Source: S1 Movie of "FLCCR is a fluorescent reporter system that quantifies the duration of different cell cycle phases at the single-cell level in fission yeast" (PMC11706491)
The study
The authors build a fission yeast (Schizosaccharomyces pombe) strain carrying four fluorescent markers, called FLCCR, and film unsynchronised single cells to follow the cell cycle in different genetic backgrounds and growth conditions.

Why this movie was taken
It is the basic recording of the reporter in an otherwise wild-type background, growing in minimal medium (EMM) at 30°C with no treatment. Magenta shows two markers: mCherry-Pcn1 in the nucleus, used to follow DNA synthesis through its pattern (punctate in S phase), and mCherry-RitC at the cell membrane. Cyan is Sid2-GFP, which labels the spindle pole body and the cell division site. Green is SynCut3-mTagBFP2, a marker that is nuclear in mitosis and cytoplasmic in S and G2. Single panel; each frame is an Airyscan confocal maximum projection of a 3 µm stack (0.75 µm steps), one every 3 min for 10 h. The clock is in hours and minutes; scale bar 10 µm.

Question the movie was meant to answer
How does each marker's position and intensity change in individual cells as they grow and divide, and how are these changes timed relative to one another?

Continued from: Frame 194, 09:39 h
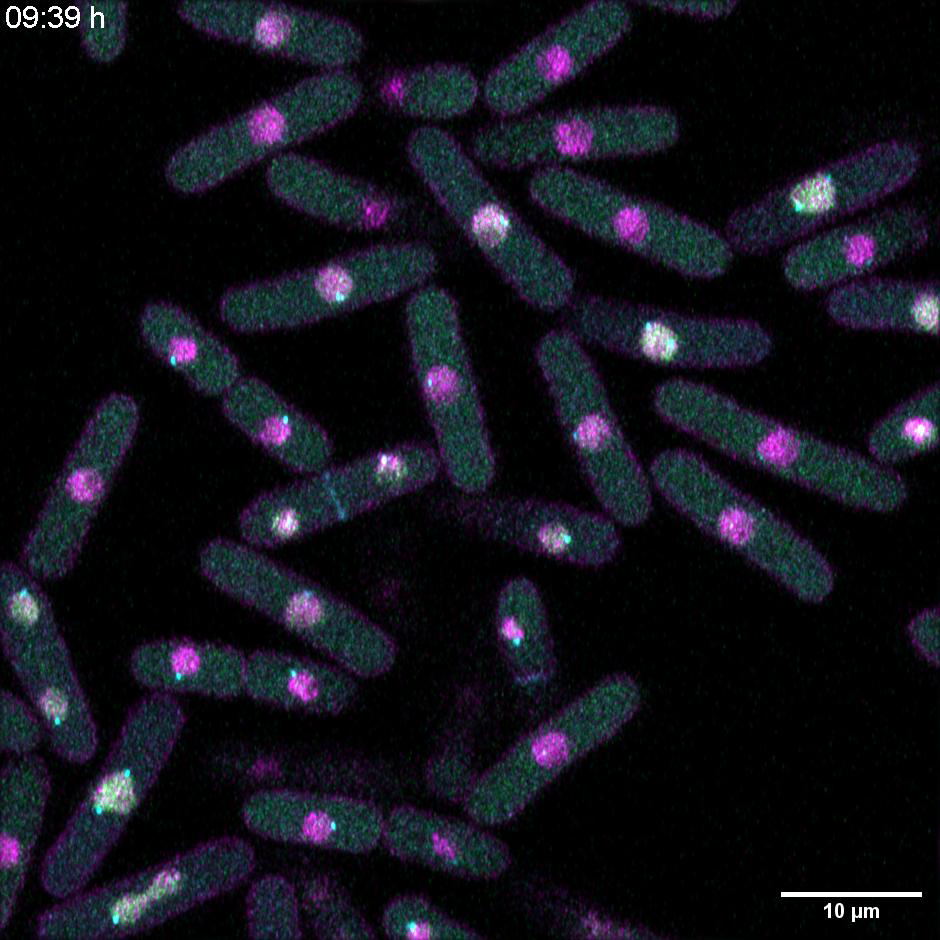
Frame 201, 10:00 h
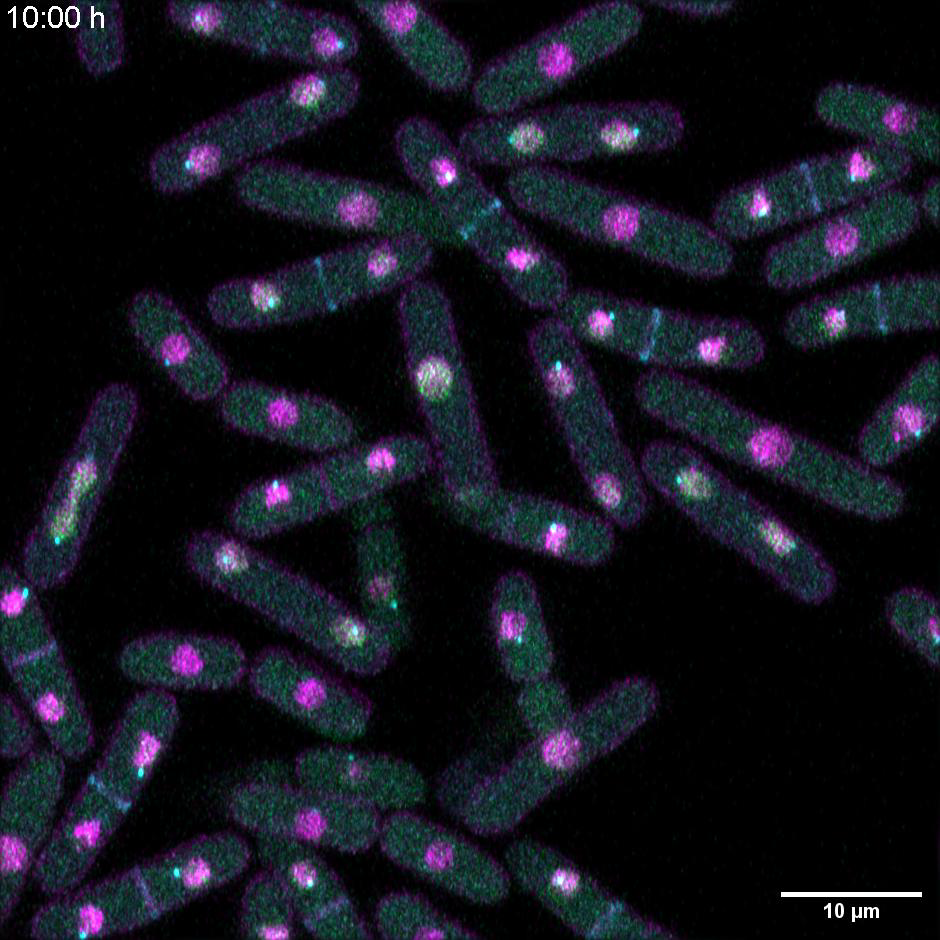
Mitosis spreads through most of the upper cells within about 20 minutes, though several of similar length still hold SynCut3 in the cytoplasm, as expected in G2. In the central upper diagonal cell, SynCut3 fills a round nucleus by 09:42, reporting active Cdk1; the nucleus elongates at 09:48 and has split by 09:54. Its sisters reach nearly 10 µm apart at 09:57, as Sid2 marks the middle, then fall back to about 8 µm by 10:00. Sid2 therefore arrives before the recoil, probably as the spindle finishes elongating. During that recoil most remaining SynCut3 leaves and Pcn1 becomes bright and compact, consistent with falling Cdk1 activity and nuclear compaction or clamp loading.

The central vertical cell imports SynCut3 only by 10:00, while another at far left is a dumbbell. The lower diagonal cell gains its RitC partition by 09:54 but stays straight.

Over 10 hours, the order holds: SynCut3 entry, anaphase, Sid2 at the middle, SynCut3 clearance, RitC partition, separation; patchy Pcn1 spans the last steps, consistent with S phase.

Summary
Fission yeast grow by tip extension, then couple Cdk1-driven mitosis to septation. The cells start in interphase, probably G2, with even nuclear Pcn1 and cytoplasmic SynCut3 (00:00). When mitotic Cdk1 activates, existing SynCut3 moves into the nucleus and the cytoplasm dims. About 9–15 minutes later the nucleus stretches between Sid2-marked poles and splits. Sid2 reaches the division site roughly 15–27 minutes after SynCut3 entry, as septation signalling is expected to rise while Cdk1 falls. A RitC-marked partition replaces Sid2 about 20 minutes later, and sisters bend apart abruptly roughly 10–15 minutes after it appears, probably once the septum is digested and turgor acts. Sid2 then fades from the newborns' poles, and patchy Pcn1 becomes even as they lengthen.

Lower-family entries begin at about 00:27, 03:15, 06:06 and 08:42; the central upper cells follow from about 01:09, 03:57, 06:54 and 09:30. Cycles often last about 2 h 48 min but range from about 2½ to 3⅓ h. The four starting cells' descendants, joined by cells at the edges, fill the field by 10:00.

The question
The movie answers order and timing clearly, but Pcn1 and intensity only partly. SynCut3 enters round nuclei first (06:06–06:12; 08:48) and fills anaphase nuclei (07:24, 08:30). Sid2 moves from poles to the division site while some SynCut3 remains nuclear (07:24, diagonal cells), so these steps overlap: the nuclear-to-cytoplasmic SynCut3 ratio roughly halves in the 18 minutes after Sid2 arrives. The RitC partition follows (07:24, lower cells), then separation. In 12 nuclei from six divisions, Pcn1 becomes about a third brighter and markedly less even, peaking about 18 minutes after Sid2 arrives, and is near its G2 pattern by 30–36 minutes, around separation. That is consistent with S phase spanning septation, but nuclear area also dips by about 15%, so compaction contributes and S-phase start is unresolved. Display scaling, tilting cells and 3-minute sampling limit these values.

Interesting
First, the first entries of the lower family and central upper cells keep an offset of about 40–50 minutes through successive rounds, yet cells enter mitosis at about 13–18 µm, and some sisters differ by 30–40 minutes (01:09 and 01:51; 08:48 and 09:30). Inherited timing or size may contribute; tentative, since few founders were filmed. Lineage tracking of birth size, growth rate and entry size, including in *wee1* or *cdr2* mutants, would test this; in other work Cdr2 acts as a size sensor, with entry near 14 µm (PMC3956294).

Second, a SynCut3 remnant stays beside bright Pcn1 for over ten minutes after Sid2 arrives, perhaps in the nucleolus. The lag is fairly certain, the location a guess. A nucleolar marker (Gar2) and blocking export would separate retention from slow export.

Third, Sid2 reaches the middle within about one frame of maximal separation of the sister nuclei, which then recoil, typically by about 1 µm (07:45–07:48, 09:03–09:06, 09:57–10:00). This held in nearly all of 21 divisions followed, though a few recoiled only slightly. Spindle disassembly and septation signalling may share a trigger; the timing is fairly certain, the cause a guess. Filming tubulin with Sid2 every 20 seconds, with *klp9* deletion or septation-network mutants, would test whether they are coupled.

